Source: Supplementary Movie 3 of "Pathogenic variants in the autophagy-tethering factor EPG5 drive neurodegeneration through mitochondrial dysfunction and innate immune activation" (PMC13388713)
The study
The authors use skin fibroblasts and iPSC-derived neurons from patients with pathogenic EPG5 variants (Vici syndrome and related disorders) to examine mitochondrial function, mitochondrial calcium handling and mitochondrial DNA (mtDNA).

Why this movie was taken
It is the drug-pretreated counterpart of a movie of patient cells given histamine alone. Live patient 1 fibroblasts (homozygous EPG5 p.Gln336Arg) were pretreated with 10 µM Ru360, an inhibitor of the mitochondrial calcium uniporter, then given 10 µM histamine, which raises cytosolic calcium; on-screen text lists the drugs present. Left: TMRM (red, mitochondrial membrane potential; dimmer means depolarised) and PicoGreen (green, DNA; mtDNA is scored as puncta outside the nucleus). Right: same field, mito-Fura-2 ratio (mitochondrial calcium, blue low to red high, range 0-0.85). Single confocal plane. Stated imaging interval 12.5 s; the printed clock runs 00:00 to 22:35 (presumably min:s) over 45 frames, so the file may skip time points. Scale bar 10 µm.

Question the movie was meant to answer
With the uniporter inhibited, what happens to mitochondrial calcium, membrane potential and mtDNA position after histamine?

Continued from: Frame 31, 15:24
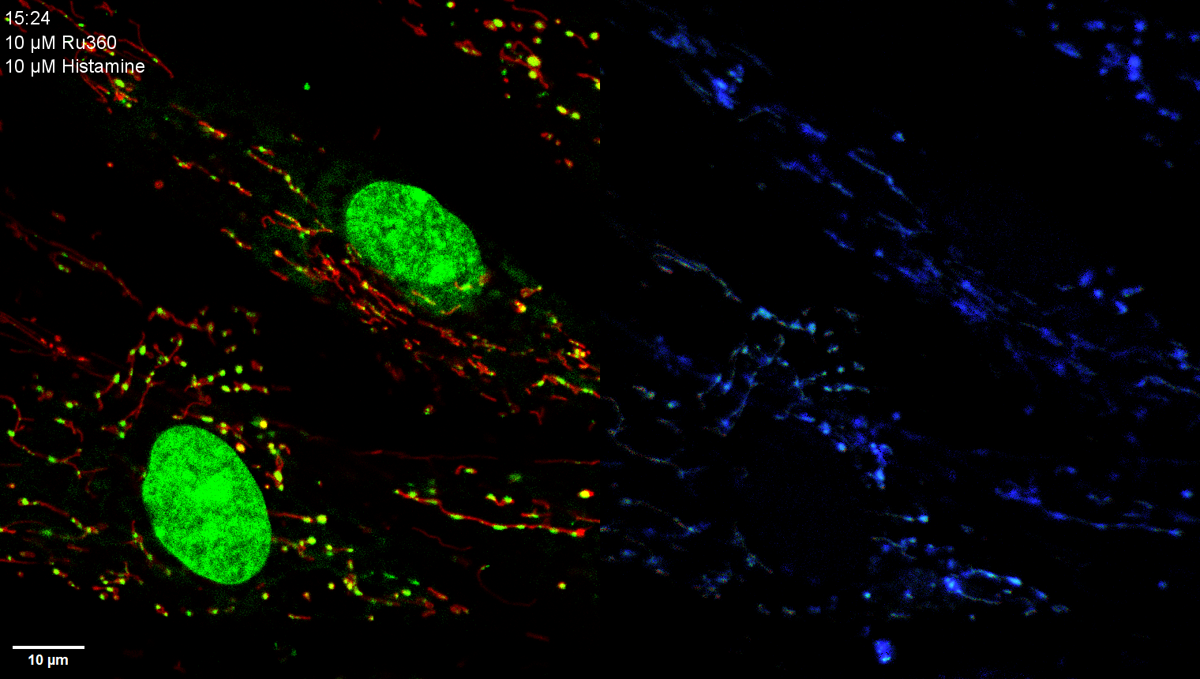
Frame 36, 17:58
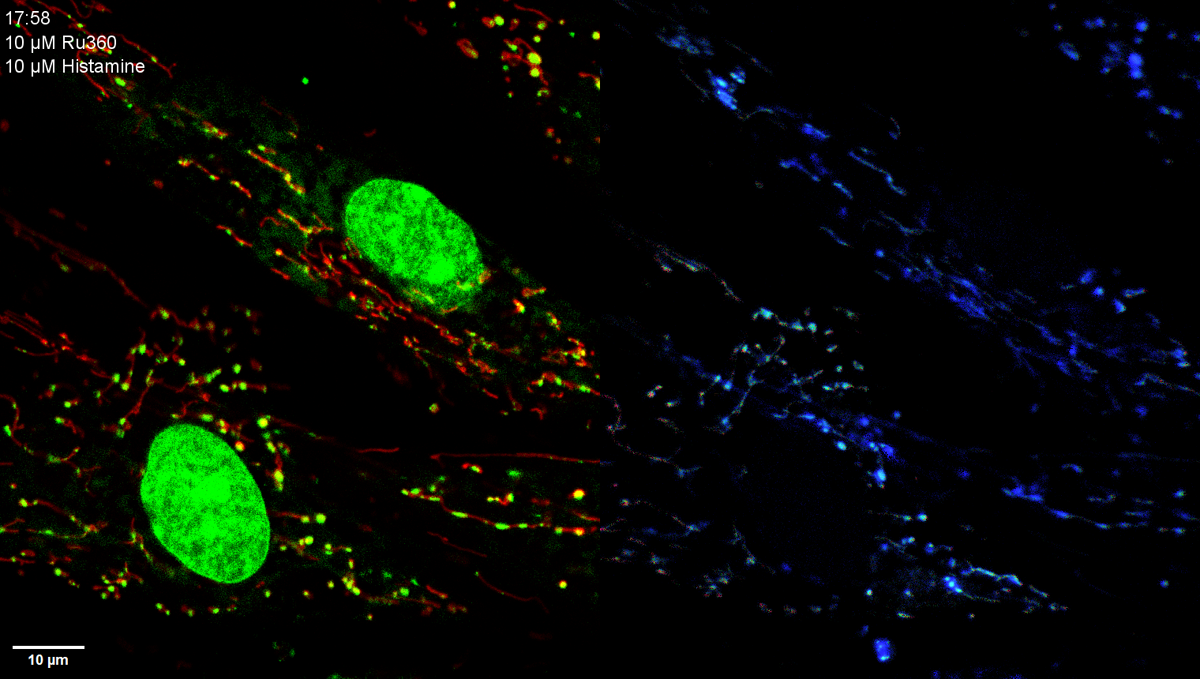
Single mitochondria keep losing their potential one after another while their neighbours hold it. A short tubule below the lower nucleus loses TMRM at 15:54, a pair of joined rounded mitochondria and a separate one in the neighbouring cell at 16:25, and a short tubule to the right of the lower nucleus at 17:27. Mito-Fura-2 still marks them at low ratios, so these are depolarisations without calcium overload, and the branch that collapsed at 13:51 has not recovered. In the neighbour's pair the nucleoids are still bright when TMRM first disappears and fade to about a third within half a minute. Loss of potential therefore comes first; mtDNA loss or dye escape could follow. Accumulating light exposure is one plausible cause of the quickening pace.

Above the lower nucleus the mito-Fura-2 ratio creeps up as branches dim and blur. Mixed-hue speckles on the faintest tubules and brighter nuclear PicoGreen suggest focus and ratio noise rather than a slow leak. The PicoGreen haze around the upper nucleus spreads, without a clear rise in bare puncta; redistributed dye or more cytoplasm in the plane seems likelier than escaped mtDNA.

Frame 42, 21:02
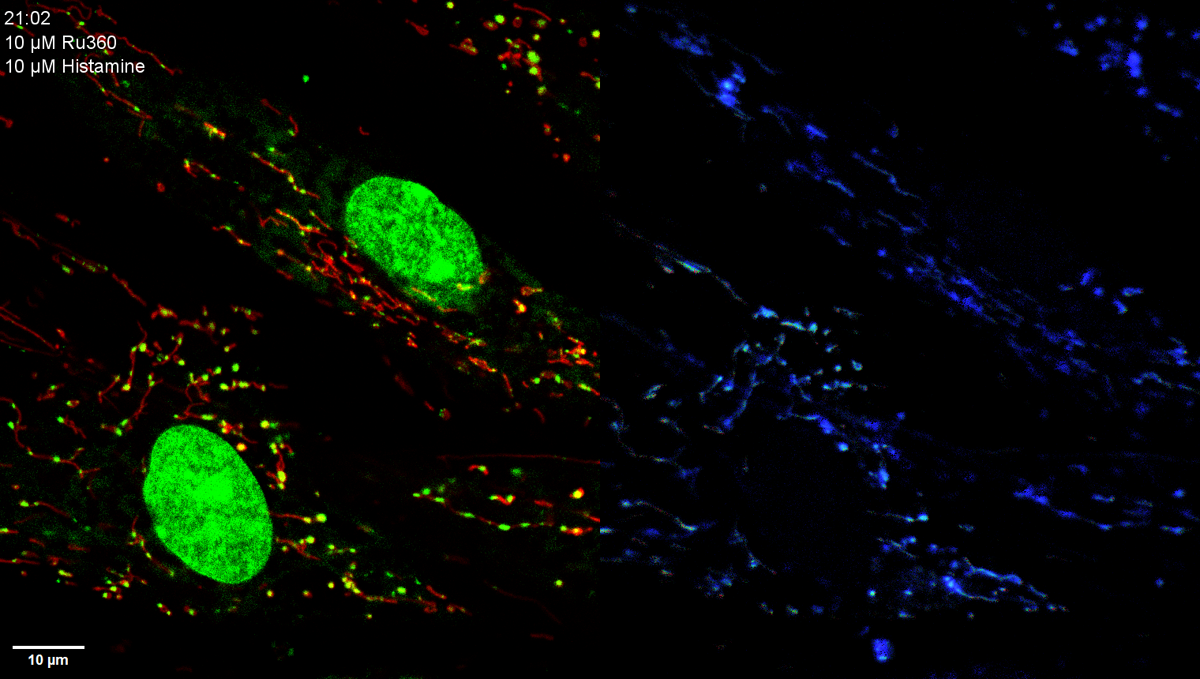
Local losses of potential become more frequent, some lasting and some reversible, about nineteen minutes after histamine was first listed. At 18:28 a large mitochondrion at the upper cell's far end loses TMRM, as do a rounded mitochondrion and a short branch left of the lower nucleus. A short tubule in the upper cell follows at 18:59, and others near the lower nucleus by 20:32. The rounded mitochondrion repolarises by 20:32 and the branch beside it by 21:02; at 21:02 the rounded mitochondrion's nucleoid is already brightening in its old place. PicoGreen again follows the potential, so mtDNA need not have left.

At 21:02 the long beaded mitochondrion right of the lower nucleus has lost about half its TMRM since 20:32, while adjacent short tubules have not. Its nucleoids and mito-Fura-2 remain, so one continuous organelle is starting to depolarise along its whole length.

Matrix calcium shows no delayed overload. The lower cell's ratio falls back slightly as its speckled tubules sharpen, supporting noise and focus as the cause of the earlier creep. The straight tubule above the beaded one fades, perhaps leaving the plane. The haze around the upper nucleus weakens rather than accumulating.

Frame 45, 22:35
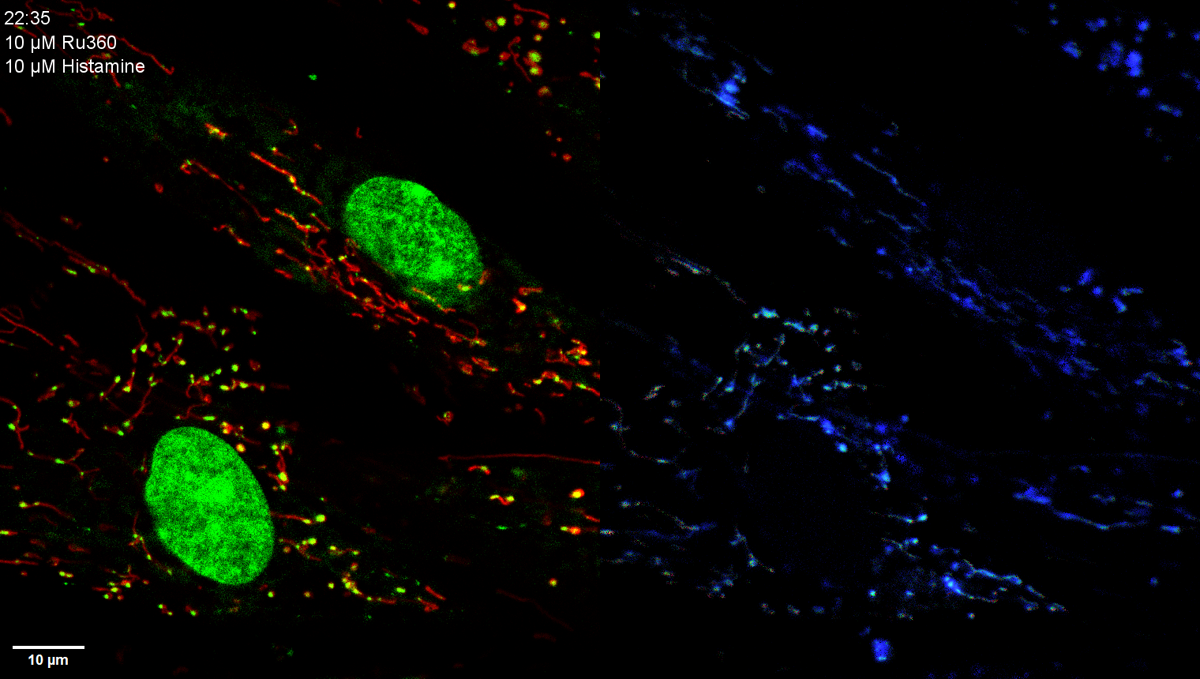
The long beaded mitochondrion right of the lower nucleus completes its collapse. Its TMRM, already halved at 21:02, is gone by 21:33, and most of its sharp nucleoids give way to a patch of diffuse PicoGreen that has largely faded by 22:04, leaving two or three small puncta. Mito-Fura-2 still outlines it at a low ratio, so neither defocus nor calcium overload readily explains the loss. A calcium-independent permeability transition or local light damage could collapse one continuous organelle this quickly. The patch could be mtDNA dispersing, but dye leaving depolarised mitochondria would look similar, so release is possible rather than proven.

This is not the only failure. A tubule cluster at the upper cell's far end also empties of TMRM at 21:33 within a faint PicoGreen haze, and a small mitochondrion to the lower right of the lower nucleus does so at 22:04. By contrast, a ring-shaped mitochondrion above the lower nucleus, empty from 20:32, repolarises at 22:04.

Most other mitochondria keep TMRM and their nucleoids. The lower cell's slight, speckled ratio rise is within earlier fluctuations, and the straight tubule brightens again. Ru360 therefore accompanies low matrix calcium, without preventing local collapse of the potential.

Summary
Respiration charges the mitochondria, and that voltage retains TMRM and would drive calcium in through the uniporter. At 00:00, with Ru360 alone, these EPG5-variant fibroblasts had polarised mitochondria with nucleoids spaced along tubules or inside rounded organelles. Matrix calcium was low, but higher in the lower cell. Histamine, listed from 02:03, should release ER calcium, although no cytosolic signal confirms this. The slight ratio rise at 02:34 came with brighter nuclei, and similar steps recurred at 09:14, 14:53 and 22:35 without new drug, so focus explains it as well as calcium does. Single mitochondria, however, lost TMRM while mito-Fura-2 still marked them: one at 05:08, brief reversible losses at 10:16 and about 12:20, a whole branch by 13:51, and more than ten others from 15:24 onward. The largest late collapse, right of the lower nucleus, began by 21:02 and was complete at 21:33. At 14:22 and 21:33 diffuse PicoGreen appeared around failing nucleoids and then weakened. Most of the network stayed polarised and did not fragment progressively.

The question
The movie answers this partly. With Ru360 present, histamine produced no sustained or large rise in matrix calcium, most mitochondria stayed polarised, and most mtDNA puncta stayed on mitochondria. The exceptions are repeated, local depolarisations at low ratio, mostly after 13:51; mtDNA dispersal there is possible but unproven. In the paper's histamine-only movie of this patient's cells, TMRM fades across the whole network to about half by 18 minutes while the mito-Fura-2 ratio, though noisy, moves upward; here overall TMRM does not fall. That fits uniporter block limiting uptake and general depolarisation, but these are single fields with unmatched bleaching and settings. Two minutes of baseline are too few to say whether histamine, Ru360 or light caused the local failures. Evidence of a cytosolic calcium rise, proof that Ru360 entered these cells, a field without histamine and more fields are needed.

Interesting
First, collapses took one organelle or one branch and spared its neighbours, so electrical continuity probably set the boundary. Several reversed within one to two minutes, and mito-Fura-2 stayed, which argues against prolonged, wide pore opening if the dye is free in the matrix. A flickering pore, another proton leak or light damage could fit, and the rising frequency suits accumulated light. The potential loss is fairly certain, its cause is not. Cyclosporin A and reduced illumination would separate these.

Second, nucleoids faded after TMRM was lost and brightened in place when it returned (11:17, 21:02). PicoGreen therefore probably reports potential as well as DNA; the cyanine DNA dye SYBR Gold likewise needs polarised mitochondria to stain nucleoids (PMC6143240). I am fairly confident that fading alone does not show mtDNA extrusion. Labelled TFAM with a matrix protein, or DNA immunostaining after fixation, would test it.

Third, the lower cell's higher ratio preceded histamine and largely persisted, and rounded mitochondria carried large PicoGreen puncta from the start. Uniporter gatekeeping, calcium export or uneven dye loading could explain the ratio; a genetically encoded matrix sensor would help. Mitophagy is reduced in p.Gln336Arg fibroblasts (PMC12577676), so the large puncta may reflect poor clearance, which is a guess. Super-resolution TFAM and DNA imaging in control, patient and EPG5-rescued cells would test it.

